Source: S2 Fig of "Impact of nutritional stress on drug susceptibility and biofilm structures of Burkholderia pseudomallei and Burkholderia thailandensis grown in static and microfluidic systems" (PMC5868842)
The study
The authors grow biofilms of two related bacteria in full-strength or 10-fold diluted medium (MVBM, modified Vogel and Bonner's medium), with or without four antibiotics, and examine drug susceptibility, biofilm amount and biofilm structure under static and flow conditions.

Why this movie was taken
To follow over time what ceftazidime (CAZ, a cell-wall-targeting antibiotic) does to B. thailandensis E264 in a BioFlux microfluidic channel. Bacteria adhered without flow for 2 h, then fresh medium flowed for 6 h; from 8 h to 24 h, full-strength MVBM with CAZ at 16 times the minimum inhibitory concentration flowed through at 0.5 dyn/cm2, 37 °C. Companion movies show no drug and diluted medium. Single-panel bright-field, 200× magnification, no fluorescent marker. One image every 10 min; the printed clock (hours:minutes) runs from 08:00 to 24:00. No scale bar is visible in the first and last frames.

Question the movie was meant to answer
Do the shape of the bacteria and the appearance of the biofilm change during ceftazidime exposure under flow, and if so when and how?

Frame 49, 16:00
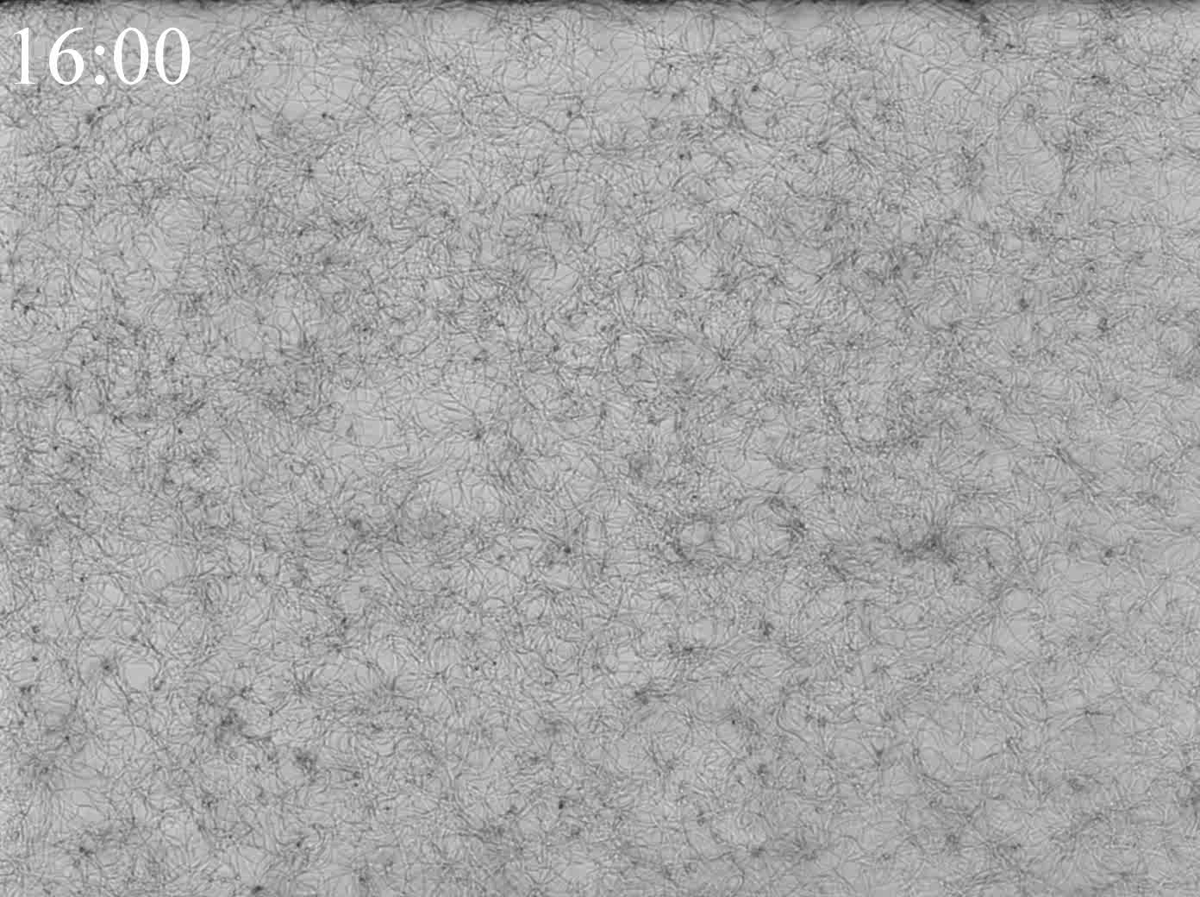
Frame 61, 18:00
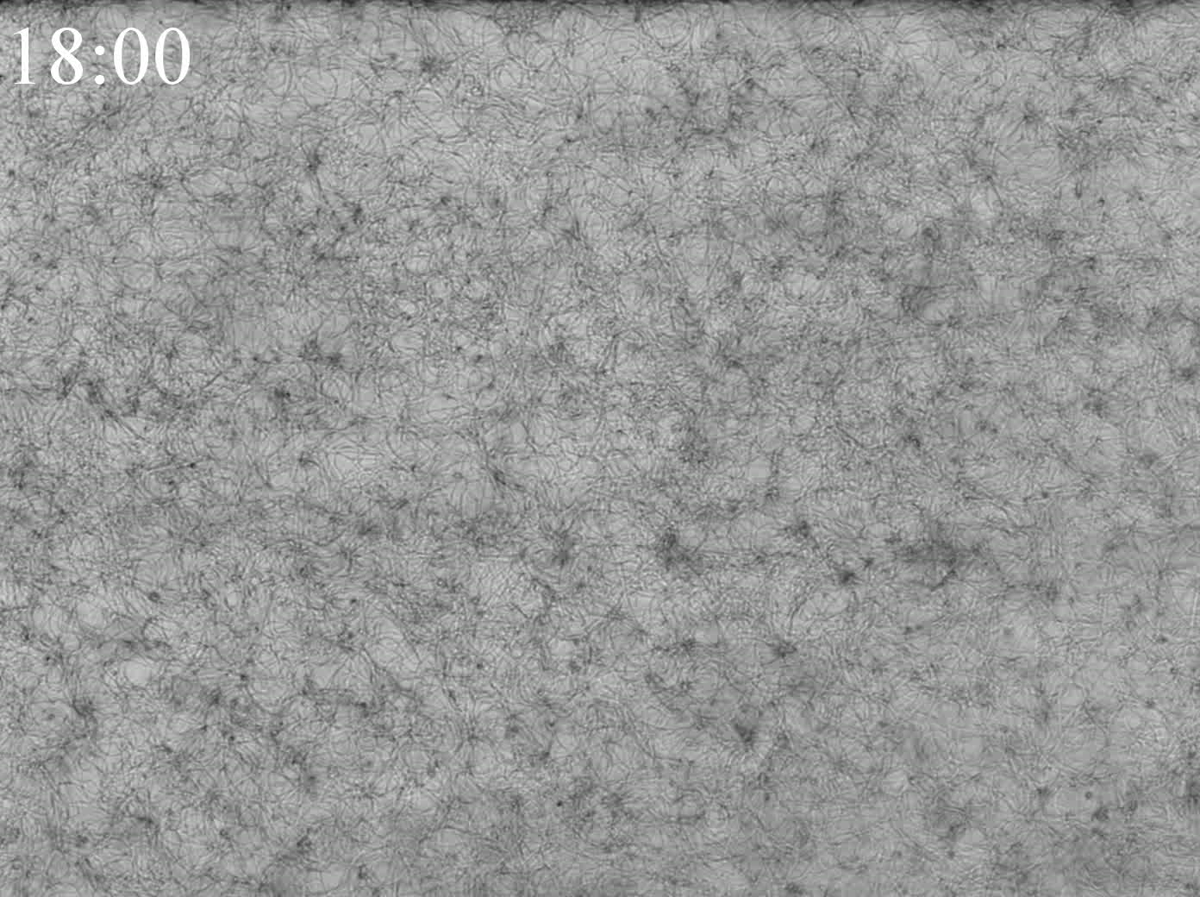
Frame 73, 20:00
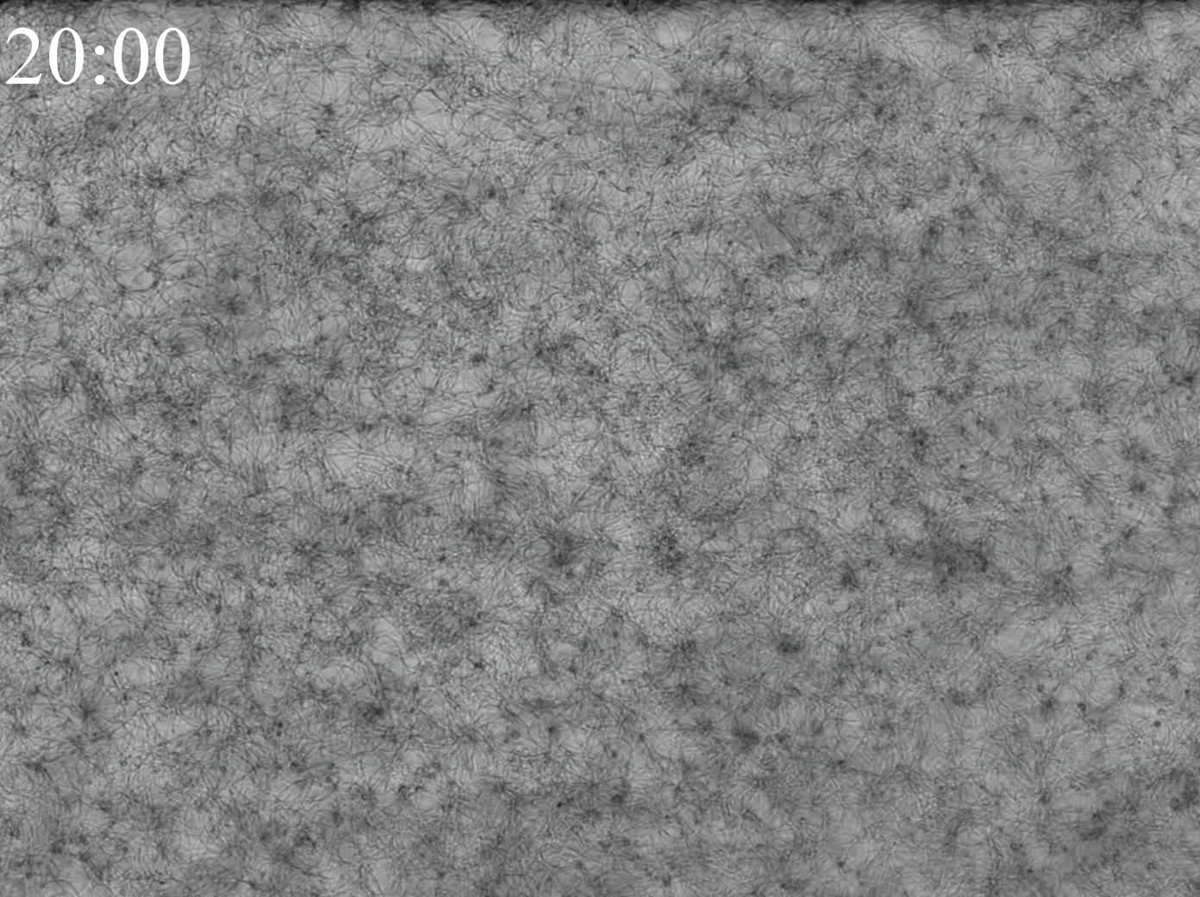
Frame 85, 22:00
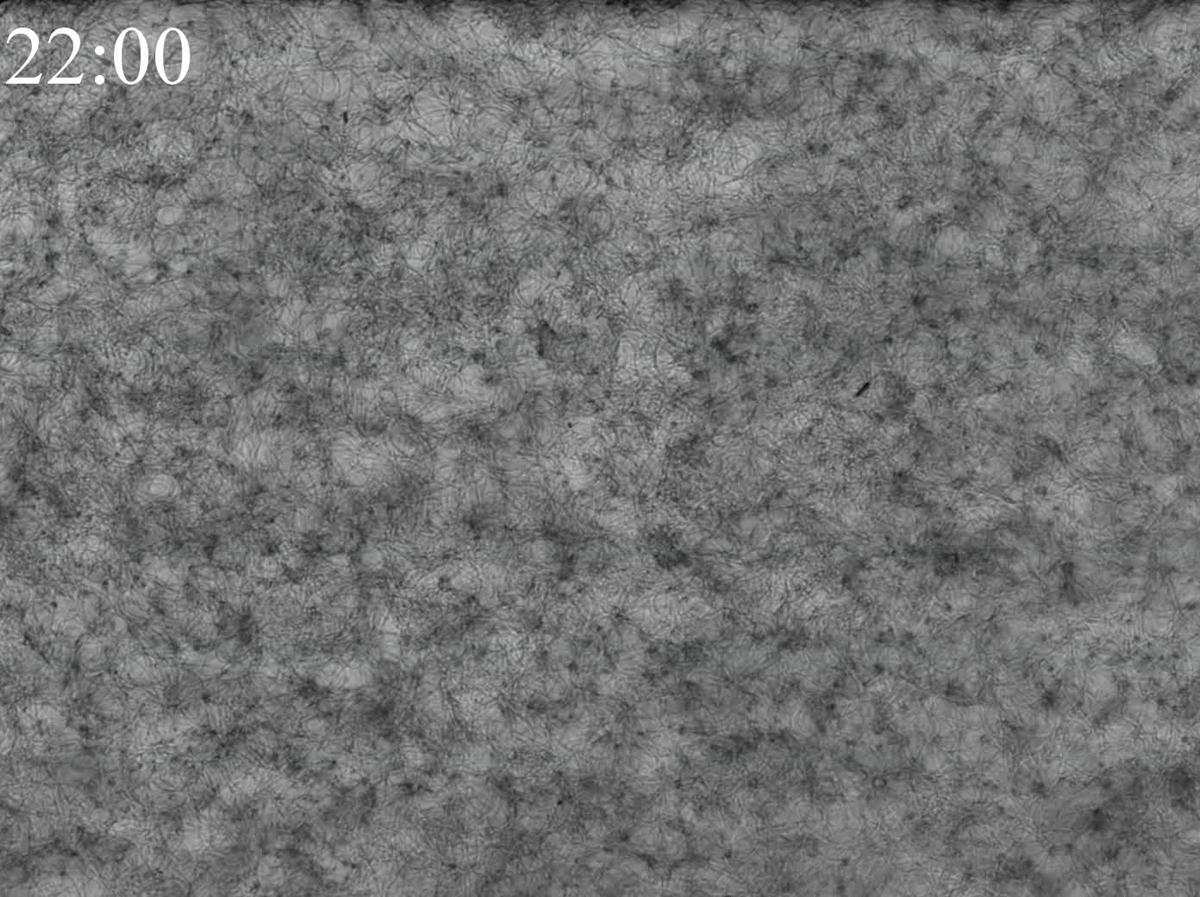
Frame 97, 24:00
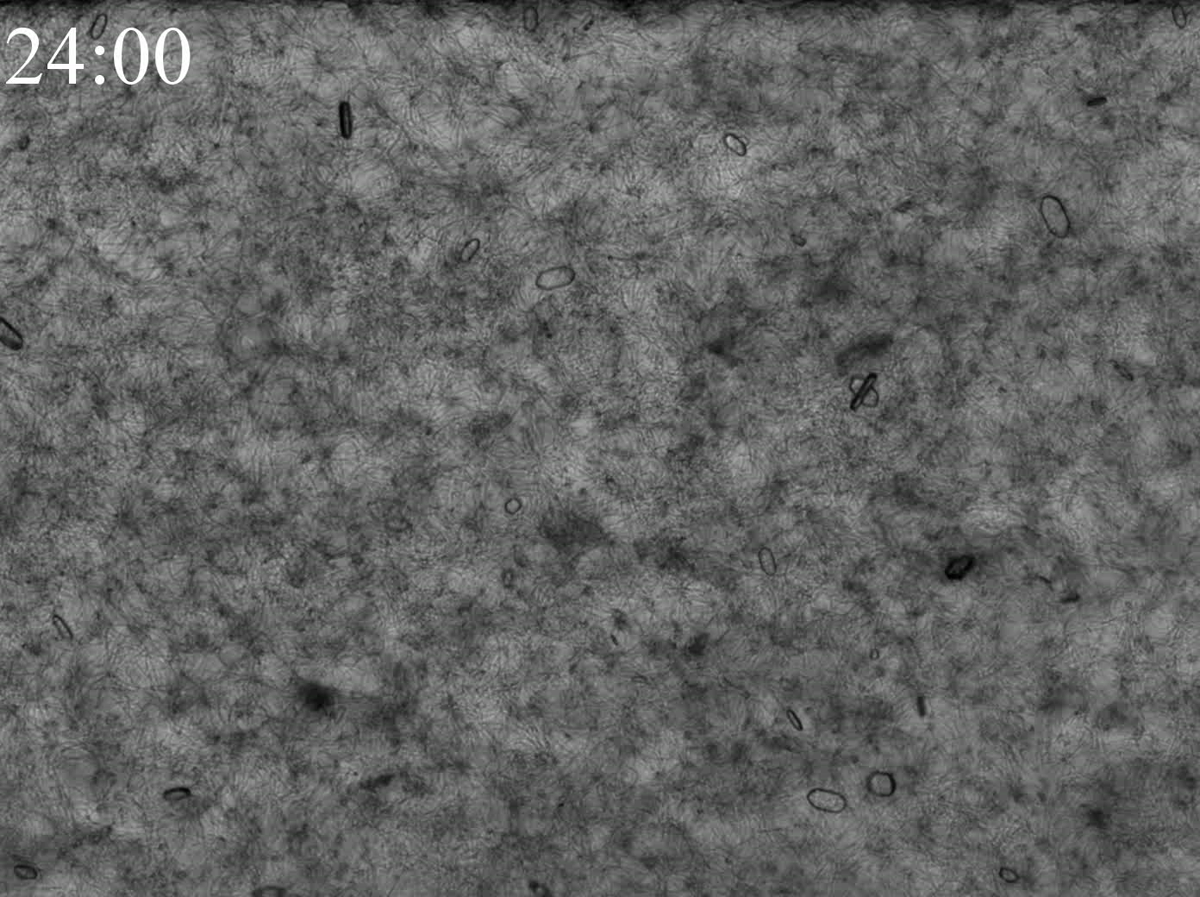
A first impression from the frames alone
Faceted crystals grow in the ceftazidime-treated mat in a late, nearly synchronous burst. Seen: straight bars and thin-rimmed oval or six-sided bodies appear far apart from about 21:30, nearly all by 23:00, and enlarge where they first appear. The background predicts only changes in cell shape and biofilm. Established: bacterial metabolism can shift pH or release oxalate and so precipitate phosphate or oxalate salts. Inference: the mat crossed a chemical threshold late. Besides struvite or calcium oxalate, ceftazidime itself or a drug-derived solid is a candidate the notes did not consider. According to the notes, the drug-free and diluted-medium companions show no such bodies at 24:00, so rich medium and drug may both be needed, though each condition is one channel.

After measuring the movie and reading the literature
Crystal-like bodies appear late in one drug-treated biofilm
Near the end of one 16-hour antibiotic movie, 24 of 24 followed crystal-like plates and bars started within two hours and grew where they appeared in the bacterial mat, an event visible in the paper's own figure but not mentioned in its text; what they are and whether the drug causes them is untested.

The tests that would settle cause and identity were not possible: there is no polarised light, chemistry, pH, cell-free drug channel or second channel of this condition. What follows is one field of one channel.

The movie shows Burkholderia thailandensis under ceftazidime becoming a thick felt of filaments. Late on, bars, thin-rimmed ovals and near-hexagonal plates appear. I followed 24. First visible frames run from 81 to 92 (21:20-23:10), median 22:30, read by eye; 24 of 24 then enlarge where they arose. Washed-in debris or a focus change would not do this. The largest reaches about 43 by 22 pixels, roughly 18 by 9 um by the bar in Fig 6. The reader's observation holds, with 'nearly synchronous' meaning just under two hours.

Growth later slows in 9 of 11 fitted bodies. Body 8 keeps its rate and body 7 speeds up. Draw-down of a shared solute would fit, but I did not separate clock time from each body's age, so this is a lead only.

No other movie shows such bodies by eye. In the drug-free rich channel the best ring score equals that of a crystal-free main frame, and 9 of 12 implanted bodies score above it, so the absence there is fairly but not fully secure. The detector misses many real bodies and gives an uninspected high score in S3. Nor does absence in S1 prove a drug effect: the treated mat passed S1's final optical extinction at about 21:00, just before the first body. Drug, density and channel accident remain entangled.

Plates, bars and a crossed intergrowth make crystals very likely, but that is inference. A paper using the same named medium lists about 2.4 mM calcium with citrate, magnesium, ammonium and phosphate, so calcium oxalate, calcium phosphate and struvite are all possible. The relative B. glumae secretes oxalate, and the rounded plates lean me to calcium oxalate at about 40%; searches of two B. thailandensis proteome papers gave no support. Solid ceftazidime is less likely at 64 ug/ml, and the dilute drug channel shows none.

Fig 6 of the source paper prints several of the bodies at 24 h, unmarked, and its text discusses only filaments and density. Bacterial mineral formation is well known (abstracts). The nearest paper I opened concerns oxalate secretion without biofilm crystals in the passages returned. What is left as new is modest: a real, overlooked event, timed in one movie, of an ordinary kind.

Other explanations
All untested. 1) Calcium phosphate such as brushite (about 22%): calcium and phosphate are plentiful in MVBM; rounded ovals fit less well. 2) Struvite (about 15%): magnesium about 0.8 mM, ammonium and phosphate are in MVBM and bacteria can shape struvite (abstract); needs a pH rise, which 2% glucose does not favour. 3) Ceftazidime, a breakdown product or a secreted organic metabolite (about 13%): only a drug channel has the bodies, but 64 ug/ml is dilute (general knowledge; dose) and S4 with drug at the same multiple shows none. 4) Not crystals - bubbles, giant cells or spheroplasts (about 10%): bars, six-sided outlines and a crossed intergrowth argue against; the oval outlines alone would not. Cutting across these: channel accident (evaporation, altered inlet chemistry, blocked flow) as the trigger cannot be excluded with one field of one channel. Rejected for the 24 followed bodies: washed-in debris, drift, focus or display change.

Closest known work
Nearest opened: PMC10576180 (passages), B. glumae secretes oxalic acid under quorum sensing. Same genus and a possible oxalate source; different species, no drug, no crystals in biofilm in the passages returned. PMC12716132 (opened, passages): recipe of the same named medium with calcium, citrate, magnesium, ammonium, phosphate; B. pseudomallei biofilm; no crystals in passages returned. PMC10272358, PMC12322963, PMC2820546 (opened, word searches): no crystals or oxalate production in passages returned. Abstract only: PMC8546246 (oxalate as public good in B. glumae), PMC8401856 (calcium oxalate in biofilm-like media), PMC7794283 and PMC4025044 (bacteria induce struvite or phosphate crystals). PMC7283594 not available. What is left as new: time-resolved onset and in-place growth of crystal-like bodies in one drug-treated Burkholderia biofilm under flow, already printed but unremarked in Fig 6.

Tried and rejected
Template matching failed: filament texture in crystal-free frames scored up to 0.73, like non-self hits in frame 97; a check returned nothing. Ring detector: moderate only, misses bodies, fails in sparse S3, and counts above 1.0 barely separate main frame 73 (16) from 97 (19). Ellipse fits before onset follow background, and widths stuck at 8.0 px are a fitting artefact; neither is used. Onsets are read by eye by one reader, not by a threshold. No step in whole-frame intensity or sharpness at onset.

